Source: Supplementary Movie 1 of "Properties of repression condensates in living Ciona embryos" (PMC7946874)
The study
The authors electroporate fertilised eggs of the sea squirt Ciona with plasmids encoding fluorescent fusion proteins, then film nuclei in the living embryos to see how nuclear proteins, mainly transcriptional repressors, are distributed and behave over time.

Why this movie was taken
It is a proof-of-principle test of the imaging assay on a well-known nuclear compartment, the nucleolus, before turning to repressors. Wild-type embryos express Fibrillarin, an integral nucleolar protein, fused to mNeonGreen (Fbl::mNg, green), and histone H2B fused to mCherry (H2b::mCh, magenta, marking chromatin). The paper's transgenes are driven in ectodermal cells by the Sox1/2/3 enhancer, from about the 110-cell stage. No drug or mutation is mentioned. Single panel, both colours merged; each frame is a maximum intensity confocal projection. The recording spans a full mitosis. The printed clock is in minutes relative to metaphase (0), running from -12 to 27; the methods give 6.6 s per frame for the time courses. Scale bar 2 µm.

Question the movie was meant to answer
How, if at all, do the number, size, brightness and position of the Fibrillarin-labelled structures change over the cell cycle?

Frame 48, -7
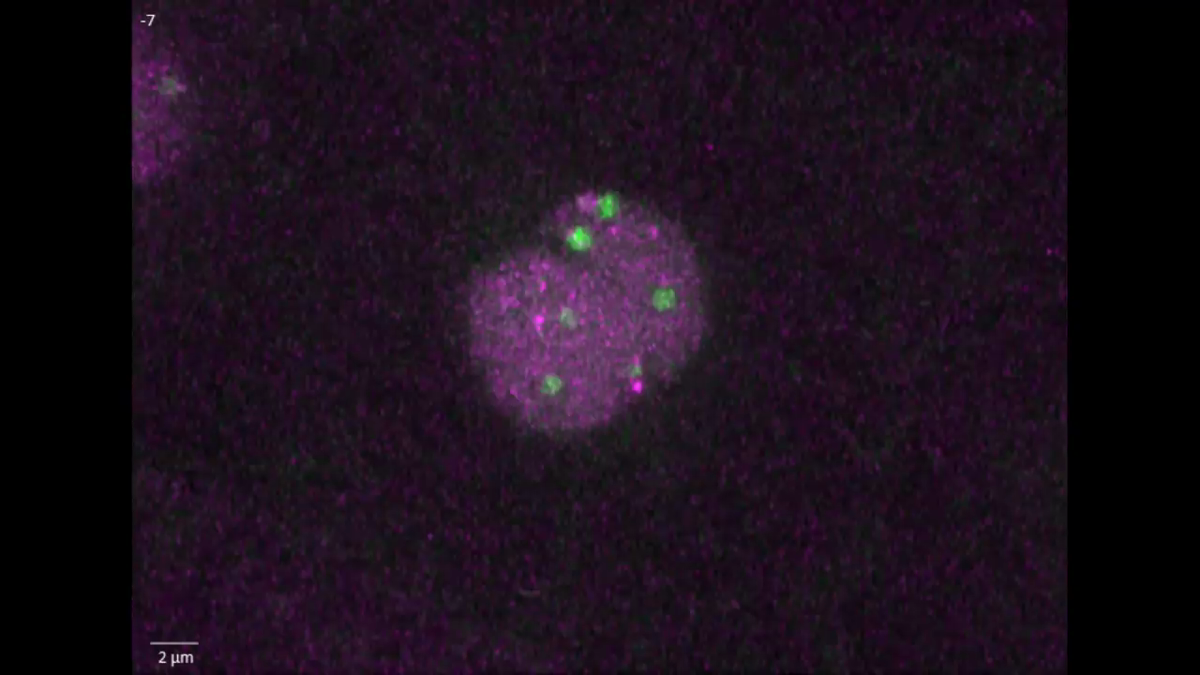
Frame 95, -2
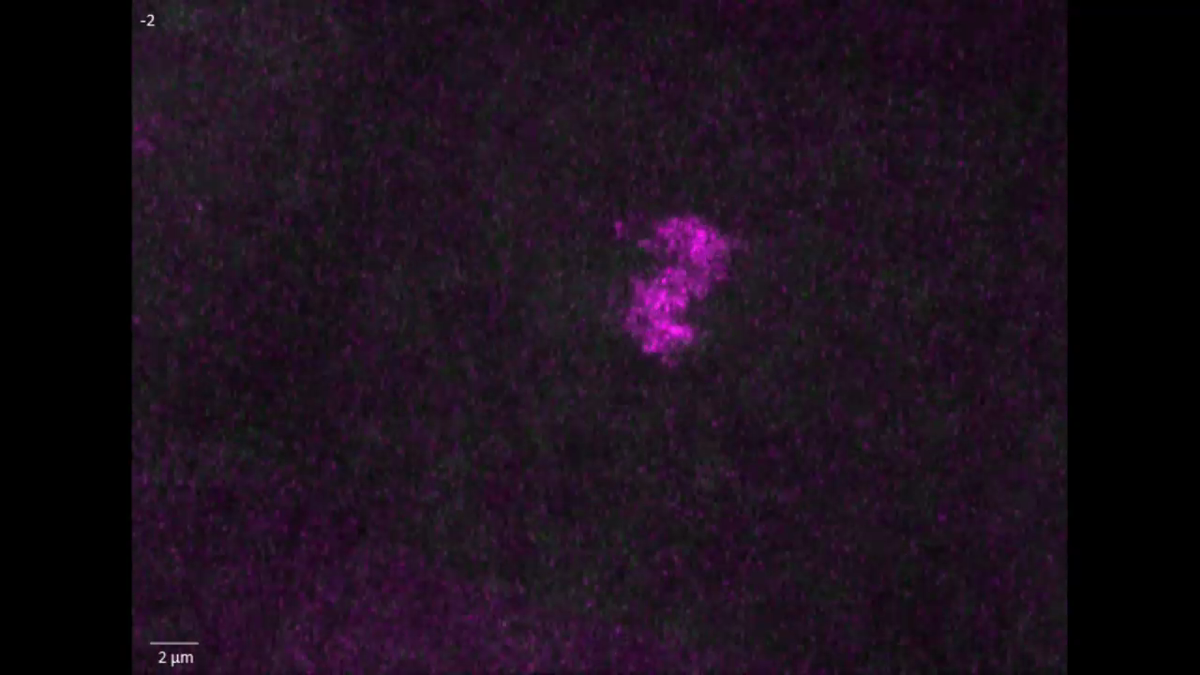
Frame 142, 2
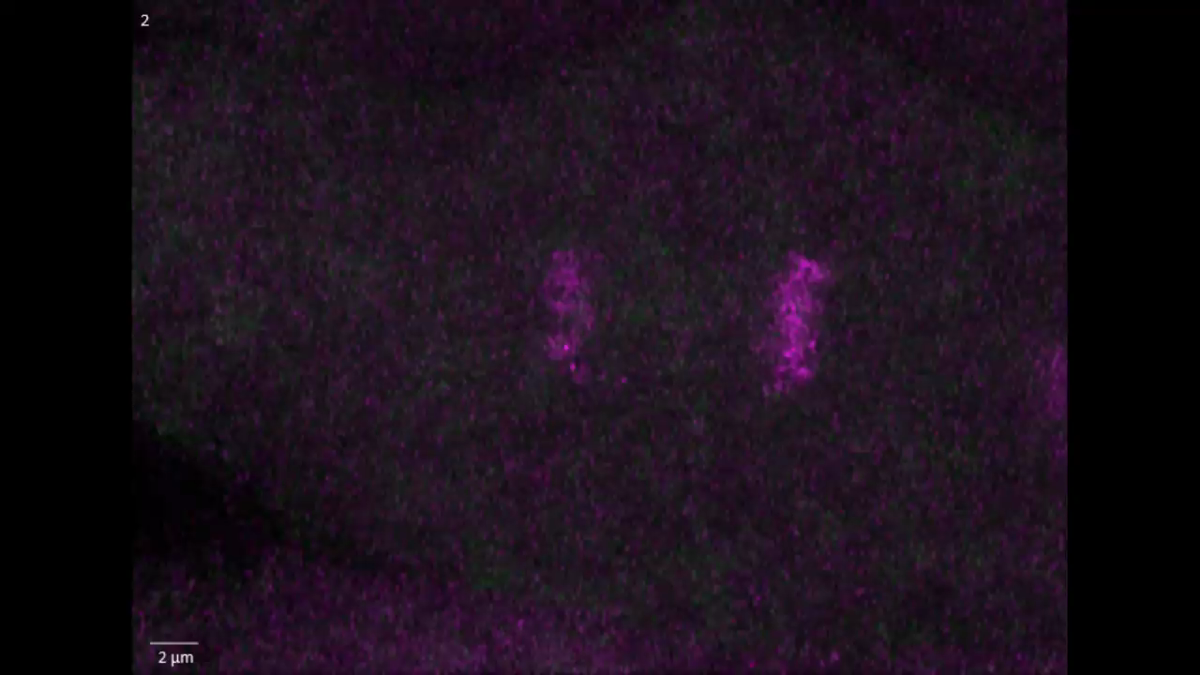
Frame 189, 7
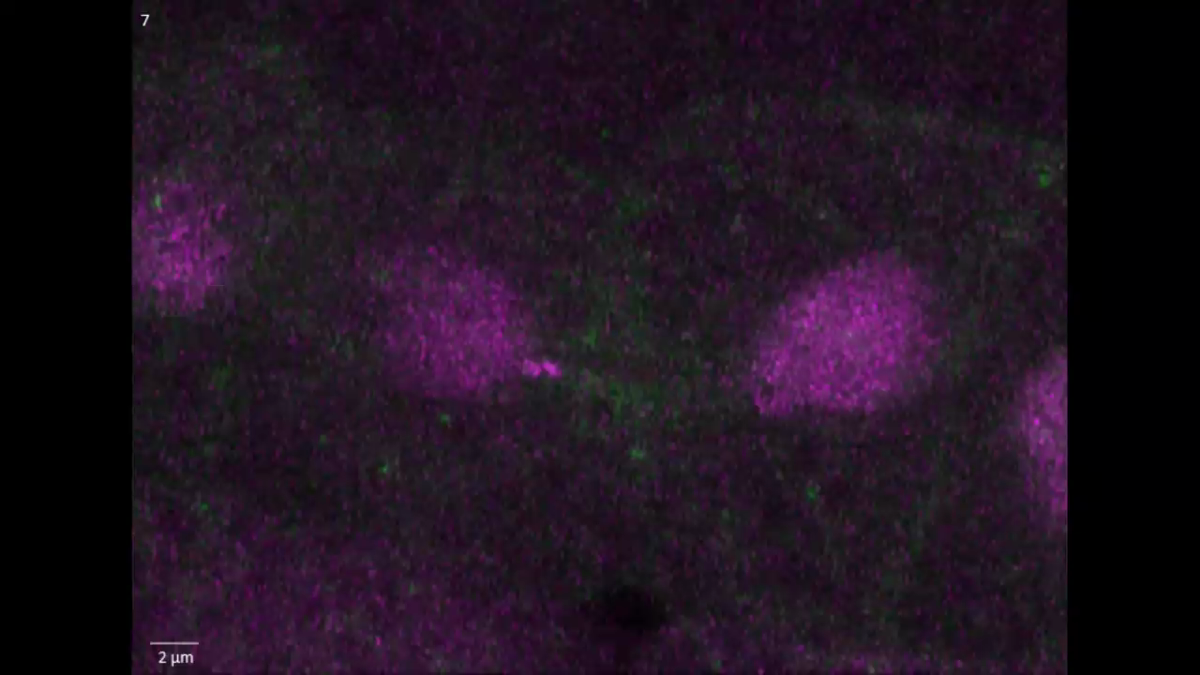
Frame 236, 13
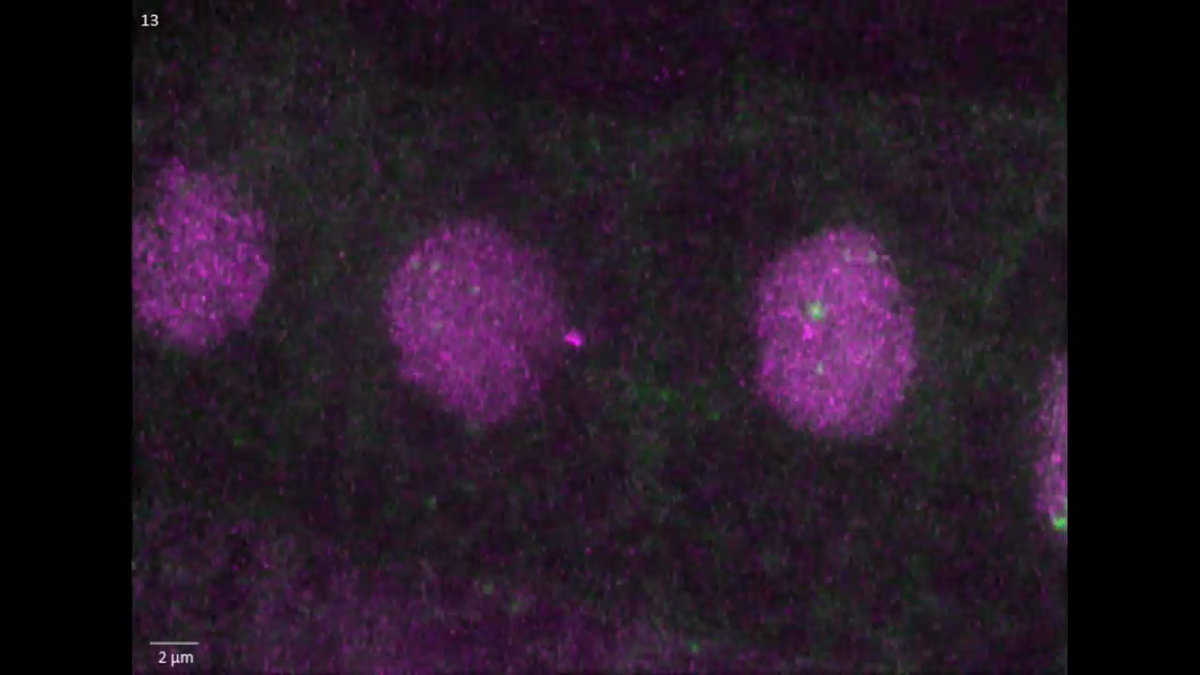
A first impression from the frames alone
Dense H2B bodies may be a recurrent, inherited nuclear satellite rather than a one-off segregation error. Frames: compact H2B material sits at an indentation of the mother nucleus before mitosis. Two compact H2B fragments part at telophase, one toward each daughter, and one stays outside its nucleus beside a notch at 22-25. A separate extranuclear H2B dot recurs near another cell's nucleus from about frame 286 to the end. None has detectable Fibrillarin. Inference: similar bodies in two generations and near a second nucleus suggest a recurring class, such as chromatinised clusters of electroporated plasmid. Late-resolving chromosome ends, or a fragment shed by the neighbour's own division, would also fit. If it is plasmid, this would show how transgene mosaicism arises in Ciona.

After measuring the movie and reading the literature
Stray histone-marked bodies in three dividing Ciona cells
In two of three well-framed cell divisions filmed in sea squirt embryos, and in one partly framed division, small dense histone-marked bodies lay apart from the main chromosomes and moved towards daughter nuclei, but whether they are foreign plasmid DNA, stray chromosomes or something without DNA was not tested.

The identity of these bodies could not be tested: no plasmid, centromere or DNA label, and no plasmid-free control, exists in the movies. The one possible test of inheritance, following the mother's patches through mitosis, failed (0 of 1).

What is seen is narrower than the first reader's claim. Separate histone bodies occur in 2 of 3 fully framed divisions and in 1 partly framed division.

In the main movie, a matched pair of H2B spots appears between the separating nuclei as the furrow closes. They are lost in noise until f161 and clear by f165. They are almost equally bright, move apart from about 3.6 to 8 um, and each holds about 3-5% of its nucleus's projected H2B signal, with no clear Fibrillarin. The right one reaches its nucleus. The left one is seen by eye beside its nucleus for most of the recording, but automatic detection recovered it in only about 4 of 31 samples. Another dot is seen on and off beside the cropped nucleus at the right edge.

The mother nucleus has two dense rim patches, both touching nucleoli. They may be ordinary heterochromatin. Thin arms trailing from the anaphase plates at f140 are an equally good source for the pair.

In Movie 4, with a different green protein, a compact body parts from the chromosomes, moves about 6 um in 40 s, lies about 12 um from the plate, then reaches the right daughter. The path was followed with hand-set anchors after a free track failed, and the signal fades before contact, so merging is not proven. A neighbour has a body approaching its reforming nucleus. Movie 3's central division is clean.

Poorly segregating chromatin fits these three cells best. One-sided delivery and off-axis position (1 event) favour acentric DNA such as plasmid; the equal pair and trailing arms (1 event) favour a chromosome error. The signal share fits either, and varies from 2.5 to about 12% in Movie 4 with focus. An aggregate without DNA remains possible.

Figs 1 and 5, the text passages and the supplements do not discuss the bodies. The nearest paper opened describes persistent, asymmetrically inherited plasmid foci in mammalian cells (PMC10559310). What remains is a possible ascidian case of a known kind. Plasmid FISH or LacO/LacI, with injected H2B mRNA as the plasmid-free control, would decide.

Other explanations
1. Endogenous chromosome or chromatid that lags, bridges or fails to congress (about 40%). For: trailing arms; equal sister bodies; 2.7-5% of a nucleus in the main movie, near the 3.6% of one chromosome in 28 (karyotype recalled, not checked). Against: the Movie 4 body lies far off the spindle axis. The size test is weak: the Movie 4 ratio is about 4.6% at f125 and 2.5% at f145, but about 12% at f117 when the plate is partly out of the stack.
2. Chromatinised clusters of electroporated plasmid (about 35%). For: 30 ug of each plasmid; off-plate position and one-sided delivery (1 event) suit acentric DNA. Against: the equal pair (1 event); no plasmid label; no plasmid-free control; no body in Movie 3's division although it too had plasmid.
3. H2B aggregate, midbody remnant or debris without DNA (about 20%). For: compact, bright; the main pair first appears at the cleavage plane. Against: one body is seen parting from the chromosomes. Not excluded.
4. Separate question: the mother's patches are perinucleolar or rim heterochromatin unrelated to later bodies (about 60%). Both touch nucleoli, and a similar cap adjoins daughter 1's large nucleolus at f361-371.
5. Noise or codec artefact: rejected for the telophase pair and the Movie 4 central body; not rejected for single-frame patches and late spots around the left nucleus.

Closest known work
Nearest opened: PMC10559310 (passages). Transfected plasmid forms cytoplasmic foci in mammalian cells ('exclusomes'), some after leaving the nucleus, kept over divisions and partitioned asymmetrically. Same: persistent off-nucleus foci, one-sided inheritance. Differs: labelled plasmid, cultured cells; here the DNA is unidentified and the marker is H2B.
PMC8776997 (passages opened): lacO plasmid is incorporated at nuclear envelope reformation in telophase. Same: timing. Differs: identified plasmid, human cells.
Abstracts only: PMC8450102 and PMC8450109, injected DNA forming chromatinised artificial chromosomes in C. elegans embryos; PMC7618924 and PMC6972754, lagging chromosomes or micronuclei in human and mouse embryos; PMC10307639, acentric fragments clustering into one daughter.
Left as new: only the sighting in an ascidian embryo, in 3 cells; the two Ciona/ascidian searches returned no report, in openly licensed titles and abstracts only.

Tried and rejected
Fibrillarin-linked cause: telophase bodies carry none, and bodies also occur with mutant Hes.a. Repeated or spliced frames: none. Linking the mother's patches to the telophase pair: no track. Free tracking of the Movie 4 body locked onto the chromosome plate; discarded and redone with hand-set anchors. Automatic tracking of the left satellite jumped into the nucleus after about f240, and off-nucleus detection found it in only about 4 of 31 samples. H2B signal fraction as a test of plasmid against chromosome: does not discriminate. Distances in a check corrected for scale. No calls were left for further tests at this revision.

